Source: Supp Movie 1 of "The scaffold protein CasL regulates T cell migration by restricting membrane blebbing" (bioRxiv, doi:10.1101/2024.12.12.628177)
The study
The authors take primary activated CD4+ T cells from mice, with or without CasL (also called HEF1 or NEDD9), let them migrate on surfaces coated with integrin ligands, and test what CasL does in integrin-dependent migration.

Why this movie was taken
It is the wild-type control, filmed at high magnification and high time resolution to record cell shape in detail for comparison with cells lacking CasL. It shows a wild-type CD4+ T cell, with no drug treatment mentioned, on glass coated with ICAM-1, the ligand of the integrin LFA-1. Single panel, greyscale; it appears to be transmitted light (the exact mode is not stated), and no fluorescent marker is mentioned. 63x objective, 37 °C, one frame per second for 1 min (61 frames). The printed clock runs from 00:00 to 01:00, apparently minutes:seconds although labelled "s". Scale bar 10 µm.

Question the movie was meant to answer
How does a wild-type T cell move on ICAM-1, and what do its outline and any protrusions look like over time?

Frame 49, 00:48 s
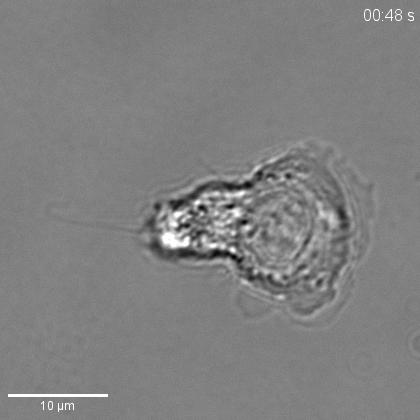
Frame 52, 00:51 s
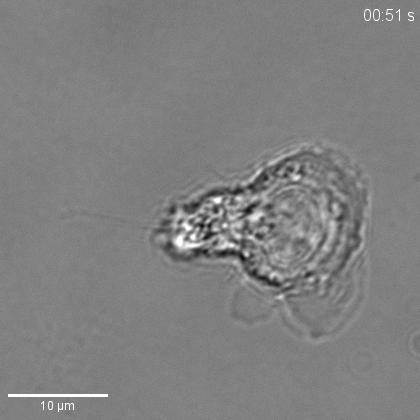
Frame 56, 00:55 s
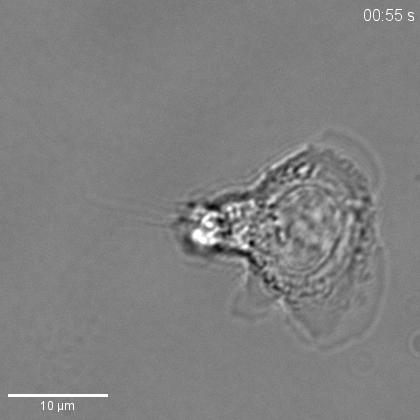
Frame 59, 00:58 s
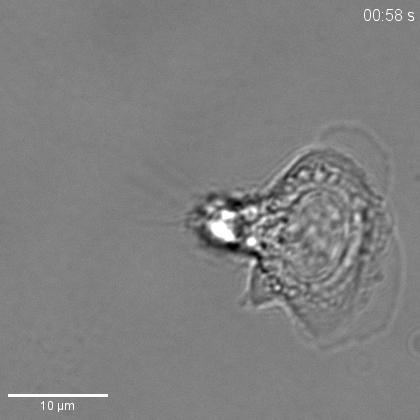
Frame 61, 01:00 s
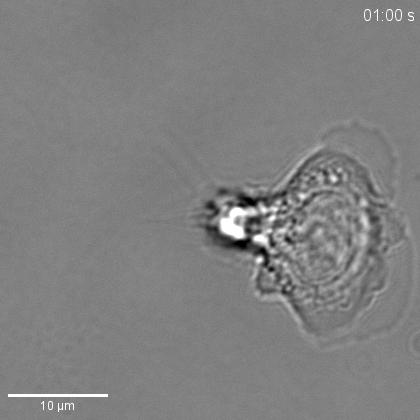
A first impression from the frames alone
One set of trailing threads swings steadily outward while another stays on the travel axis. Seen: at 00:54-00:55 the main trailing thread lies almost along the travel axis. By 00:58 and 01:00 a faint set of threads points obliquely outward, perhaps 40-50 degrees off axis, while a second thread stays near the axis. Established: towing through still fluid should align a free thread behind the cell. Inference: the outward sweep needs another cause. The uropod base or cortex may be rotating, the threads may hinge at a base moving round the uropod, or some ends may still be held off axis. Bulk flow alone explains it poorly, because the axial thread does not swing with the others. Their blur suggests they have lifted off the glass. Active turning of the rear is not mentioned in the background.

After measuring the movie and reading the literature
Freed tail thread swings as cell rear turns
In one crawling T cell, one of two thin threads behind the rear, already free at its far end, blurs and swings sideways by about 50 degrees in six seconds while the rear of the cell turns the same way by about 20 degrees; whether the turning causes the swing is untested.

The cause of this swing is untested: it happens once, in one wild-type cell, and no beads, height measurement or second event is available. What is seen is solid. A thread towed behind the uropod near the travel axis swings upward on screen from about 0 degrees (frame 55) through 11, 15, 22 and 35 to 50-53 degrees (frame 61), error 5-10 degrees, six of six steps upward. The other thread on the same uropod stays within 10 degrees of horizontal. Stage drift is negligible.

Two details change the reader's picture. The oblique 'set' is probably one thread out of focus: the single dark line of frame 55 becomes a bright core with dark flanks in frame 56, as a simple diffraction model predicts. Weak extra lines in frames 54-55, and flanks already wide near the base, mean two threads are not excluded. And the outer end was free about ten seconds earlier: tip and hook travel with the cell from about frame 46.

The reader's idea of a turning uropod is partly borne out. Optical flow shows the uropod turning in the thread's direction in eight of eight frames from 54 to 61, about 20 degrees after calibration. Several measurements speak against a simple causal link. In the first two turning frames the thread moved the other way, from 9 to 0 degrees. Step by step the two motions correlate only weakly (about 0.4, eight frames). The thread turns twice as far as the uropod, and its neighbour does not follow; whether that neighbour touches the glass could not be settled.

Thermal motion is a stronger rival than the reader allowed. A freely hinged rod of this length wanders 20-30 degrees in six seconds. In movie 2, a CasL-deficient cell, a uropod thread reads 36, 96 and 84 degrees in successive seconds and later 16, 40, 24, 44 and 40. No other movie (0 of 4) shows a steady sweep. I give 0.45 to carrying by the turning base, 0.33 to thermal swing as main cause.

The paper does not discuss these threads; its figure of this cell, Fig 3A, stops at 15 s. The nearest known result that I opened is PMC4928115: in rolling neutrophils, tether breakage lets the cell pivot and the detached sling swings passively with its neck. Filopodia can also sweep by actin twisting, on average far more slowly (PMC8960877). What is left as new is a single slow instance at the uropod of a crawling T cell, without reported flow.

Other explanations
(1) Thermal swing about a loose hinge as the main cause, 0.33. For: a free rod of 6-8 µm moves 21-31 deg rms in 6 s and 8-12 deg in 1 s (textbook slender-rod drag, no wall, no hinge stiffness); movie 2 threads swing erratically. Against: six of six upward steps (about 0.03 two-sided by chance, but picked after the fact), and frame-to-frame changes of only about 5 deg rms in f46-53, though that thread was longer and perhaps near the glass. (2) Local flow, 0.08. For: no beads in this movie; a small particle moves beside the uropod in movie 2. Against: companion thread stays, if it is free. (3) Active filopodial twisting, 0.05. Against: free filopodia in PMC8960877 turn at 0.4 ± 0.4 deg/s, about 20 times slower; for: macrophage filopodia cited there sweep at 1.2 rad/s. (4) A different fibre or one pinned to glass, 0.07. Against: similar tip position f54-56 and tip moving in the laboratory frame. For: identity across 1 s gaps is inferred. (5) Drift or global focus jump, 0.02: drift 0.25 px or less; companion stays sharp while the other blurs.

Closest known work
Nearest: PMC4928115 (passages opened), rolling neutrophils: when a tether breaks and another off-centre tether bears the load, the cell pivots, and the detached sling swings passively, forced by movement of its neck. Same: a released thread moved by its base. Differs: rolling under strong flow, tether-to-sling transition under 100 ms; the lateral swing is given as an expectation with references in the passage read, not a measurement. Left as new: one instance of a slow (6 s) swing at the uropod of a crawling T cell without reported flow. PMC8960877 (passages opened): filopodia and extracted tethers rotate by actin twist; other cells, slower mean free rotation, no turning cell rear. PMC9090490 (passages opened): periodic T cell shape changes in 3D; no thread or uropod rotation in what was read. PMC8230032 (abstract only): neutrophil tether review. Eight searches returned no title or opening on swinging uropod threads; a limited search.

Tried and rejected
Doublet fits in f54-55 mixed separate lines and in f57 partly the lower thread; not used alone. Tracking of the companion tip and a kymograph did not show whether it is fixed to the glass. A first joint script gave no output and was split into; a movie 2 panel script gave pictures only. Movie 2 readings in f46-51 and f55-56 are near the null and not used. Rejected: drift or repeated frames.

